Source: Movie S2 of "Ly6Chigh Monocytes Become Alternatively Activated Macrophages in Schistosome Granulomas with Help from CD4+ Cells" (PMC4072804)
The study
The authors image the livers of living, anaesthetised Cx3cr1-gfp/+ reporter mice, with or without infection, and use flow cytometry and cell transfer to ask where the macrophages around parasite eggs in the liver come from.

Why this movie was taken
It is the uninfected, steady-state reference for comparison with infected livers. CX3CR1-GFP+ cells (monocytes and macrophages, mainly) are green, nuclei are blue (injected Hoechst 33342), and tissue autofluorescence is in the red channel. Dark areas are sinusoidal blood vessels. White lines are the paths of individual cells, tracked by hand; only cells present for more than 5 frames were tracked. Single panel; each frame is a maximum projection of a confocal z stack, one stack every 30 s, with a printed clock running from 00:00:00 to 00:29:30 (about 30 min). Scale bar 50 µm.

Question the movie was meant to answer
How do CX3CR1-GFP+ cells behave in the liver of an uninfected mouse: do they move, and if so where, how fast and along what kind of paths?

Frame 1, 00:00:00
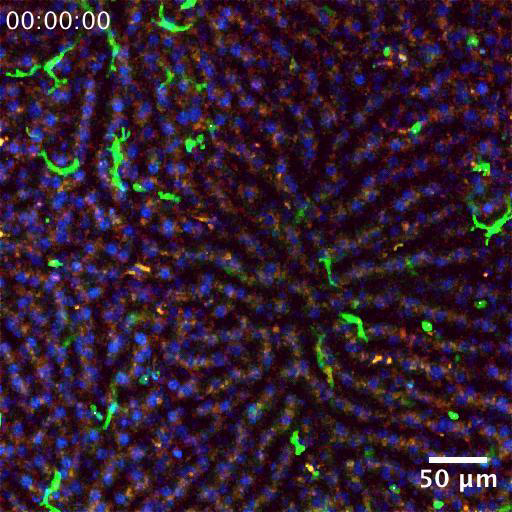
This is the parenchyma of a healthy liver, with plates of hepatocytes separated by sinusoids, the capillaries that carry portal and arterial blood to a central vein. The Hoechst-stained nuclei line up in rows between dark channels that converge near mid-field, so this is probably the area around a central venule, although flow itself cannot be read from one frame.

The CX3CR1 reporter marks a sparse, scattered population of a few dozen cells with no cluster or focus, as expected without eggs to recruit them. They take two broad forms. Compact cells about 10 µm across, many in or beside sinusoids, are probably blood monocytes. Elongated, crescent-shaped or branched cells, some over 30 µm long and most obvious away from the convergence, could be monocytes stretched along vessel walls or resident macrophages or dendritic cells, including those beneath the capsule. Shape alone cannot separate these. In other work, most adult Kupffer cells express little CX3CR1, so the main resident macrophages are probably largely unseen here.

In other vascular beds, CX3CR1-high monocytes crawl along the endothelium, surveying it. The movie will test whether these cells crawl, stay anchored or pass with the blood, and whether sinusoids set their paths. No tracks exist yet, so motility is still unknown.

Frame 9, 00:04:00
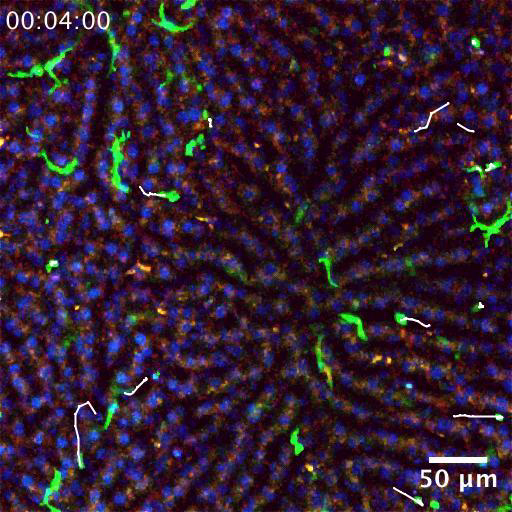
The CX3CR1-GFP+ population splits into two behaviours. Many compact cells crawl, while the large branched and crescent-shaped cells hold position and only adjust their processes. The motile cells cover 20–75 µm in 2–4 min, roughly 6–20 µm/min. Blood would carry a free cell across this field in seconds, so they are probably monocytes adhering to sinusoidal endothelium. A few round bodies seen in a single frame, including two in one channel beside an elongated cell at 3:30, may instead be passing with the blood.

Most paths follow the sinusoids, and one cell makes a hairpin turn, probably where channels join. Directions differ: a cell right of the convergence moves about 25 µm toward it and then slows, while others move away. If this is a central venule, those moving outward are travelling against flow, so drift alone would not explain them.

Crawling is intermittent: a cell near the right edge runs about 40 µm outward, then pauses. Left of the convergence, one compact cell crawls about 20 µm and merges in outline with a stationary neighbour. Two cells near the upper right vanish, having detached or left the imaged depth. A few compact cells only jitter, so roundness does not guarantee motility.

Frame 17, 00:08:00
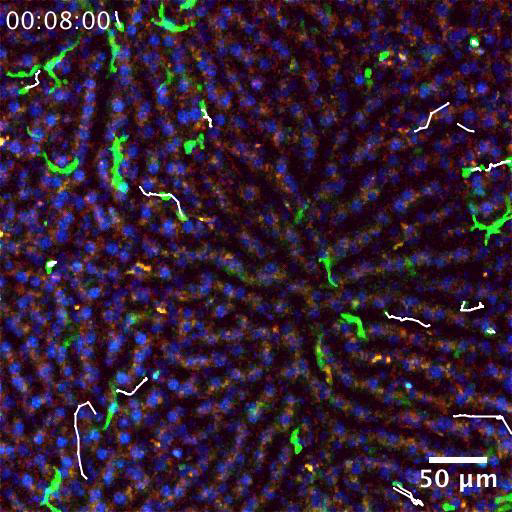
The crawling cells are working in a stop-and-go way, and they can reverse. A compact cell near the lower right turns around and retraces about 25 µm of its own path, apparently within one sinusoid. Steady flow cannot push a cell both ways, so this strengthens the case for active, adhesive crawling, probably by monocytes on the endothelium.

The two merged cells left of the convergence stay together until about 6 min. Then one stretches around a bend and advances some 20 µm in 1–2 min, while the other remains behind; which of the two left cannot be told. The elongated body of the leaver is what squeezing along a branching capillary would produce. The slowing cell right of the convergence creeps farther inward, then disappears, perhaps detaching into the blood. The hairpin-turning cell is also lost, and the paused right-edge cell turns at a bend and leaves the field.

A compact cell slides about 20 µm past a branched cell at upper left; contact is possible, but projected depth could mimic it. At 5:30 and 6:00, rows of round bodies fill a wide channel there and are gone a frame later, probably cells in transit, some perhaps caught more than once in one z stack. The large branched and crescent-shaped cells stay anchored, and no cluster forms.

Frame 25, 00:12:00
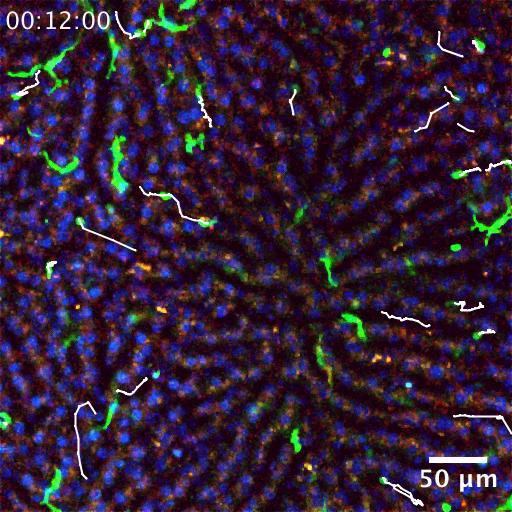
The uninfected sinusoids continually exchange CX3CR1-GFP+ cells: some attach or enter the imaged depth while others leave, with no net accumulation. A newly seen cell left of the convergence covers about 55 µm outward between 9:30 and 10:30, then stops. That is faster than the earlier crawlers but far slower than free blood flow. If the convergence is a central venule, it moved against flow, which would favour fast active movement over sliding, though flow direction remains unverified. Round bodies are unusually frequent at 9:00–9:30 and most are gone a frame later, including two near the convergence. They could be brief arrests or cells in transit; one frame every 30 s cannot separate the two. One that appears above the convergence does stay.

The bend-squeezing cell advances another 20 µm or so, then holds for about 2 min. The lower-right reverser creeps about 15 µm inward and two cells at right about 5–10 µm. At upper left, a crawler rounds a bend and ends beside a branched cell, though contact is uncertain. The large branched cells remain anchored, consistent with a resident population.

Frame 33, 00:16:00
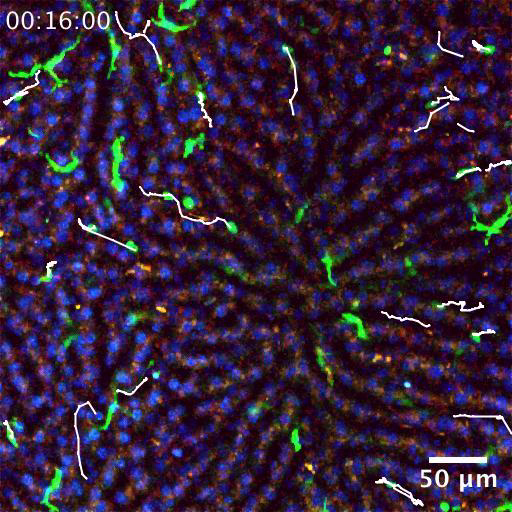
The CX3CR1-GFP+ cells are patrolling sinusoids in both directions, most of them alternating short stops with movement. The compact cell left behind by the bend-squeezing cell is an exception: it has hardly moved since about 6 min, so some compact cells stay arrested for long. The cell that dashed outward on the left now doubles back about 10–15 µm, favouring adhesive crawling over passive sliding. A second cell appears near where that dash began and stays, about 10 µm across, perhaps newly attached from blood. Nearby, two round bodies about 13 µm apart appear at 15:30, one gone by 16:00, either a brief arrest or one moving cell caught twice in the stack.

Pauses end in bursts: the cell above the convergence waits until about 14:00, then runs some 35 µm outward within 90 s, while one at upper right reverses and heads 20–25 µm inward. The bend-squeezing cell creeps another 20 µm inward. The crawler beside the branched cell at upper left backs out and takes another channel, so any contact was brief and did not hold it.

A small branched cell retracts and reshapes its arms in place, probably sampling its surroundings; the larger ones stay anchored.

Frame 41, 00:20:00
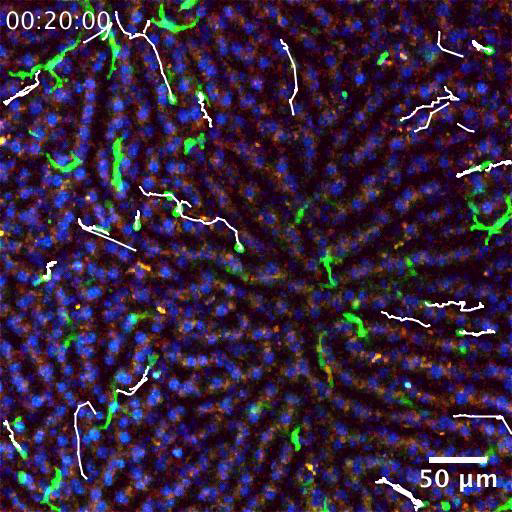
The patrolling cells keep cycling between arrest, crawling and loss. One round cell that arrested left of the convergence at 15:30 now crawls about 15–20 µm, turning into the channel the bend-squeezing cell used; it probably caught from the blood and then began patrolling. The newly attached cell near the outward dash is gone by 16:30, when a round cell appears about 25 µm away and then creeps inward. They may be one cell or two.

Direction still switches within single sinusoids. The lower-right reverser turns again and heads outward, and a cell at right backtracks about 20 µm, so crawling is not locked to flow; in other microvascular beds, too, patrolling monocytes crawl regardless of flow direction (PMC8485030). The upper-left crawler that backed out of its branch covers about 35 µm inward in 4 min, and the bend-squeezing cell advances about 20 µm, then pauses.

The cell above the convergence disappears, having detached or left the imaged depth. The upper-right reverser instead dims, probably sinking deeper, while it crawls a further 30 µm inward. At lower left, a crawler beside an anchored branched cell moves away from it, toward the convergence. Large branched cells hold position; the small one again reshapes its arms, and no cluster forms.

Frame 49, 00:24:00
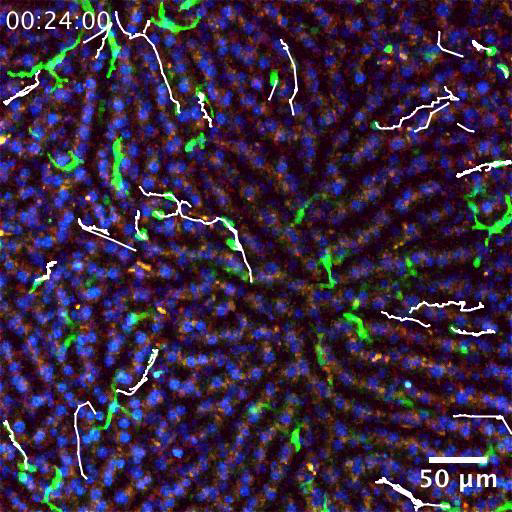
The sinusoids now show patrolling cells sharing one vessel. The bend-squeezing cell stops edging inward, reverses at about 21:00 and retreats some 20–25 µm. Meanwhile a second CX3CR1-GFP+ cell appears nearer the convergence at 20:30 and crawls about 35 µm outward behind it, fastest after 22:30. By 23:30 they are close, though identities could be confused. Crowding or a flow change might explain the shared direction, but neither is tested.

The cell that arrested at 15:30 creeps about 15–20 µm into a side branch, so sinusoid junctions offer alternative routes. Near the top, a new arrival moves some 20 µm outward in 30 s, another brief dash. In the wide channel at upper left, a faint body seen at 23:30 is replaced by a smeared streak about 30 µm farther outward at 24:00, probably one cell moving during the scan.

The dim upper-right reverser continues about 20–25 µm inward and brightens again, and inward crawling persists at right, while the lower-right reverser continues outward. The lower-left crawler pauses and backs up about 10 µm.

The large branched cells remain anchored, without clustering.

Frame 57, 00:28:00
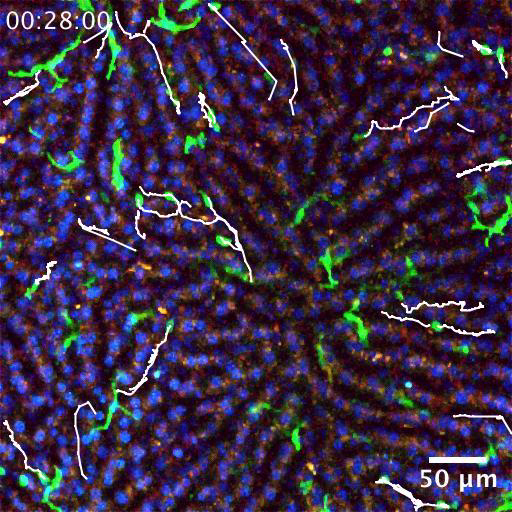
The patrolling cells now span their full range of speeds, from creeping to dashing. The new arrival near the top runs about 40 µm outward in 30 s, holds for about a minute, then runs a similar distance to the field edge by 26:00, where it stops beside a large branched cell. At roughly 80 µm/min it outpaces ordinary crawling. If the convergence is a central venule, though, it moves against flow, which sliding with the blood cannot explain, and leukocyte rolling is usually 100–1,000 times faster than monocyte crawling (PMC8485030). Fast active movement, locally different flow or a mistaken link between two cells all remain possible.

The two cells sharing a sinusoid part at its junctions: one turns about 10–15 µm into a side branch and stays, while the other continues outward some 30 µm. Their closeness was therefore brief, giving no sign of lasting clustering. Nearby, the cell first seen arrested at 15:30 moves about 15–20 µm farther and stops near the path of another cell that has just been lost.

At lower left, the crawler that had backed up now runs about 35 µm inward. Several cells at right and upper right still creep 10–15 µm inward. Another lower-left crawler reaches a branched cell, although contact is unproven. Two touching round bodies at lower right appear only at 25:00, probably in transit. The large branched cells remain anchored.

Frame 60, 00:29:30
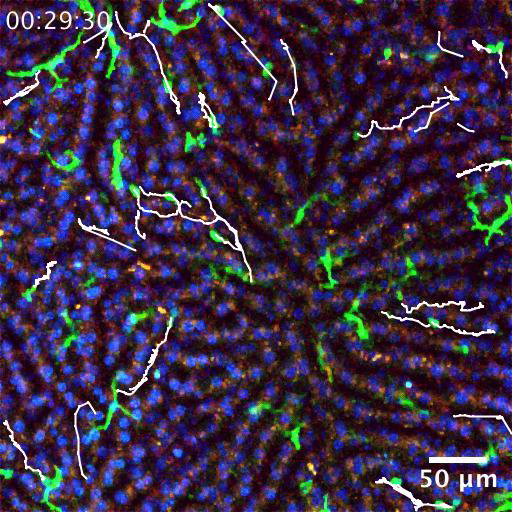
CX3CR1-GFP+ cells probably still pass through the sinusoids while the resident and crawling cells barely shift. At 28:30, three similar round bodies, about 13 and 23 µm apart, line up in one lower-left channel, and all are gone by 29:00. Three cells in file is possible, but a single cell moving with flow and caught at successive depths of one z stack would leave the same beads. The rows at 5:30 and 6:00 looked alike, so many of the single-frame bodies seen throughout may be cells in transit, although some could be brief arrests.

The crawlers end slowly. Around the shared sinusoid left of the convergence, three cells creep about 4–11 µm outward, one coming close to an anchored elongated cell, while the lower-left crawler moves some 7 µm inward. A round cell sits on the route of the earlier near-top dash from 28:30 to 29:30, so that channel now holds another arrested cell.

Over 30 min, the uninfected liver thus shows anchored branched cells, probably resident, plus compact cells, probably monocytes, that patrol sinusoids in both directions, with pauses, reversals and bursts. No lasting cluster forms, giving the baseline for egg-infected livers.

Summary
In this uninfected liver, CX3CR1-GFP+ cells are sparse and divide their behaviour between anchored and roaming. Large branched or crescent-shaped cells, probably resident macrophages or dendritic cells, keep their positions from 00:00 to 29:30 and only reshape their arms. Compact cells, probably monocytes adhering to sinusoidal endothelium, crawl along the blood channels between hepatocyte plates, though a few compact cells stay arrested.

Crawling is well established by 04:00. By 08:00 one cell has retraced its path, and another has left a stationary neighbour and squeezed around a bend. Fast outward dashes occur at 9:30–10:30 and about 23:30–26:00. From 20:30, two cells share one sinusoid, then part at its junctions by 28:00. Cells appear and vanish throughout, by attaching, detaching or crossing the imaged depth. Roughly two dozen isolated round bodies last a single frame, and rows of them at 5:30, 6:00 and 28:30 may be single cells caught repeatedly during one z stack.

No lasting cluster forms. The anchored cells could sample fixed sites while the crawlers survey the vessels, but surveillance itself was not measured.

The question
The movie answers this partly. Movement is clear: compact cells crawl while branched cells stay put (compare 00:00 with 29:30). Paths follow sinusoids, bend or branch at junctions, and run both toward and away from the convergence, with pauses and reversals (08:00, 16:00, 24:00). Slow cells creep about 2–4 µm/min, active crawlers make 6–20 µm/min, and dashes reach 55–80 µm/min; these are estimates from projected paths. Elsewhere, patrolling monocytes make about 9–36 µm/min, with or against flow (PMC5742122), so the crawlers fit and the dashes do not. Tracking only cells present for more than 5 frames excludes brief passers-by. Cell identity, luminal position and direction relative to flow remain unproven, because neither lineage markers, endothelium nor flow are labelled. Other lymphoid cells also patrol: NKT cells crawl in healthy liver sinusoids at about 16.5 µm/min (PMC8485030), so speed does not identify a monocyte.

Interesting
1. Both tracked fast dashes run away from the convergence. If it is a central venule, passive sliding with flow cannot explain them. Either the cells move actively, local flow differs, or separate cells were linked. Confidence in direction is moderate; in mechanism, low. Labelled plasma or beads and faster imaging would test this.

2. Different cells use the same routes: left of the convergence, and at right, where a later cell's inward path meets an earlier cell's track by 29:30. Adhesive endothelium could favour these routes, or the network may simply offer few. Reuse is fairly certain, preference is not. Compare many tracks with simulated walks on the mapped vessels, then block LFA-1 or other integrins.

3. Several anchored cells near the convergence look more branched at 24:00–29:30 than at 00:00: the GFP-bright area there roughly doubles after about 15 min, against a rise of about a third elsewhere. They could be sampling more actively or responding to imaging. But background signal also rises in every channel while sideways drift stays within about 1 µm, so a brightness or depth change could simply reveal faint arms. Confidence is low. Vary laser dose and correct depth and brightness using nuclei.

